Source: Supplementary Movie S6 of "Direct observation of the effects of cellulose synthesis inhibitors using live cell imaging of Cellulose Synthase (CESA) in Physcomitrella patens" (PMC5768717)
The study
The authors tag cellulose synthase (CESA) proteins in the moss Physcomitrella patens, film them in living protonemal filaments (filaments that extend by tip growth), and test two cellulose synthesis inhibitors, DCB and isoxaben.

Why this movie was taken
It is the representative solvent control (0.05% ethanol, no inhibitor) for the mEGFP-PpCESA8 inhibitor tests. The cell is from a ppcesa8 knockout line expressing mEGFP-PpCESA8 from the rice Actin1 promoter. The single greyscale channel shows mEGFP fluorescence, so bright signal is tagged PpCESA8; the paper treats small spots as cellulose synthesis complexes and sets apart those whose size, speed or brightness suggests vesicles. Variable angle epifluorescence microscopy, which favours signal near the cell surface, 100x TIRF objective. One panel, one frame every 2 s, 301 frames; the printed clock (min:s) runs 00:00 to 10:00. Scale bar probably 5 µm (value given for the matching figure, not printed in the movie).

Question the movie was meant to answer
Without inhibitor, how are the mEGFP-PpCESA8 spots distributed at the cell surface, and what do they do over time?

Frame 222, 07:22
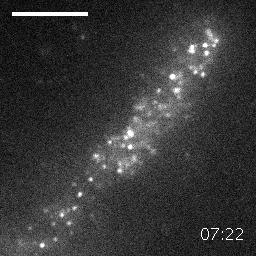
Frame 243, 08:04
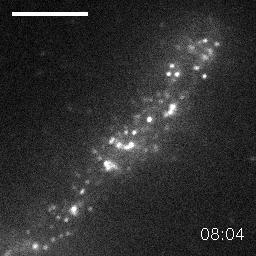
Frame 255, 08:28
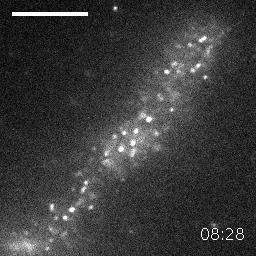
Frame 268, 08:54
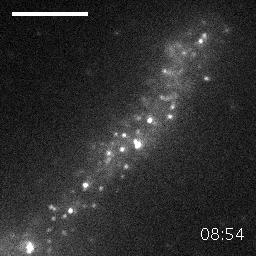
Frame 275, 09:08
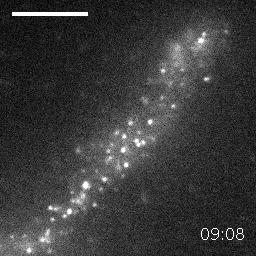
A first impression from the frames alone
One paused arrival appears to release two PpCESA8 spots in opposite directions. Seen: a bright spot switches on at a dark site at about 06:56 and stays within about 0.1 µm until at least 07:24. By 07:42-07:44 two spots straddle that site. Their spacing grows from about 0.3 µm to 0.6 µm (08:04) and 0.8 µm (08:28), with a roughly fixed midpoint. One member keeps a straight course until about 09:08, about 0.5 µm in all; the other fades. The notes reported the arrival and the splitting separately; by position they look like one sequence. Inference: one delivery event may insert two or more complexes that start synthesis with opposite headings. A nearly still bright spot below the same group (05:42-06:34) looks double at 06:50 and may be a second case. An alternative is a second complex arriving unseen beneath the first. Distances are read by eye and assume a 5 µm bar.

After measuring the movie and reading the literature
One arrival site sends out two cellulose-making spots
In three events across two films of moss cells without inhibitor, a bright spot of cellulose synthase appeared at an empty place, stayed nearly still for about half a minute or more, and then separated into two spots that moved away on different headings; whether one delivery or two supplied them is not settled.

What is not settled comes first: I could not show whether one delivery or two supplied the pair, because I did not measure whether arrivals that never split also brighten, and the films carry no vesicle or microtubule marker.

Cellulose synthase complexes reach the plasma membrane in vesicles, pause, then glide as they spin out cellulose. Here one arrival seemed to give rise to two gliding spots, and the pixels bear this out. In Movie S6 an empty site lights up at 06:56, stays a single spot until about 07:30, and from about 07:36 is two spots whose spacing grows from 0.29 µm at 07:42 to 1.26 µm at 09:08. Run backwards, both tracks meet at the paused spot at about 07:14, within a pixel. Three details need correcting: the headings are about 86 degrees apart rather than opposite, the midpoint moves about 0.3 µm, and the second spot dims but is followed to about 09:08.

In all I found three such events, in two of two PpCESA8 movies without inhibitor; the other two are in S2. They are rare among scored arrivals: 1 of 23 in S6 and 1 of 32 in S2, where the scorer missed one; reversed time gave 0 of 14 and DCB one doubtful flag in 13. That is too few for a test, and broader split counts do not exceed reversed time in S6, S1 or S3. The first reader's second S6 case is rejected.

Brightness rises before the split in three of three events: about 1.4-fold in S6 while 27 reference spots stay constant, about 1.8-fold and 2-fold in S2. It then shows no large jump as the spots part. A second load joining the first would explain this. But the S6 spot was already bright before its step, the pixels are clipped, and a compartment settling closer to the membrane would brighten too. So a double load in one delivery remains almost as likely. Chance landing is made less likely by dark sites, nearly still partners and a common origin, but is not excluded.

The source paper does not discuss this, yet its Fig 2f kymograph plots a fork whose time and place match one S2 case. In Arabidopsis the pause before gliding is well described, and a cortical compartment has been seen to split and yield a gliding complex. What is left as new is modest: in moss, both products glide away, after the site has brightened. Raw unclipped frames, scored for splitting and non-splitting arrivals alike, would decide.

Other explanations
A. One compartment carries two or more complexes, inserts once, and they separate (the first reader's reading; about 38%). For: no brightness jump at the split, shared origin, a bright S6 spot from the start, published splitting of cortical compartments. Against: the rise 8-30 s after arrival, unless that is docking.
B. A single complex plus an unrelated complex crossing or landing by chance (about 17%). For: the cell is crowded (about 67 detections per frame); general 'birth beside a track' counts do not exceed reversed time (S6 6 against 4 with young partners and 8 against 11 with old ones; S2 1 against 1 and 6 against 1); arrival counts 1/23 and 1/32 against 0/7 and 0/7 are too small to test. Against: the sites were dark, no second spot is seen walking in, both paths meet at the site, and pre-split partners of S6 and S2 case 1 were nearly still (0.06 and 0.04 px/frame) whereas reversed-time S6/S2 partners moved at 0.12-0.21.
C. A compartment dividing, both products still vesicles (about 2%). Against: slow straight travel for over a minute.
D. Artefact from drift, duplicate frames or display scaling (under 1%): no duplicated frames, negligible common drift.

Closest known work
PMC10656550 (opened; Liu 2023, Arabidopsis) is nearest: a SmaCC/MASC splits successively into two and the product lacking STL2 then moves slowly and steadily like an active complex. Same: one spot divides and a complex departs. Differs: one compartment plus one complex, not two spots leaving one site as movers; no stepwise brightening in the passages read. PMC8745698 (opened; Arabidopsis): arrival, static pause of 81 +/- 31 s, then steady movement; about 90% of insertions succeed. Same: pause then move. Differs: one particle per event in the passages read. PMC5768717 (opened, source): Fig 2f plots an unremarked fork in moss. PMC6161165, PMC5678151 and PMC11641006: abstract openings only. The primary paper on microtubule-positioned delivery (reference 18 of PMC8745698) was not found in the open searches and not read. Left as new: three measured events in moss in which both products move off, with brightening before the split.

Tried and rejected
First detection pass masked too much and found too few spots; replaced in a check. First two-emitter fit let pixels outside the disc into the cost, so its fit ratios are void; redone in a check. First split scorer was too strict and missed the known case; loosened until it found it, so its counts are not independent of the index event. It still misses S2 case 2, which stays merged longer than its window. Drift, duplicated frames and the first reader's second S6 case were tested and rejected. Exact brightness conservation cannot be tested on clipped pixels. Not run: brightness after arrival in non-splitting arrivals; reference-spot control for the S2 steps. Unexplained: S2 frame 116 shows a one-frame flash (255 against about 60-114 nearby) at the site that switches on for good at frame 131; it is not a duplicated frame.

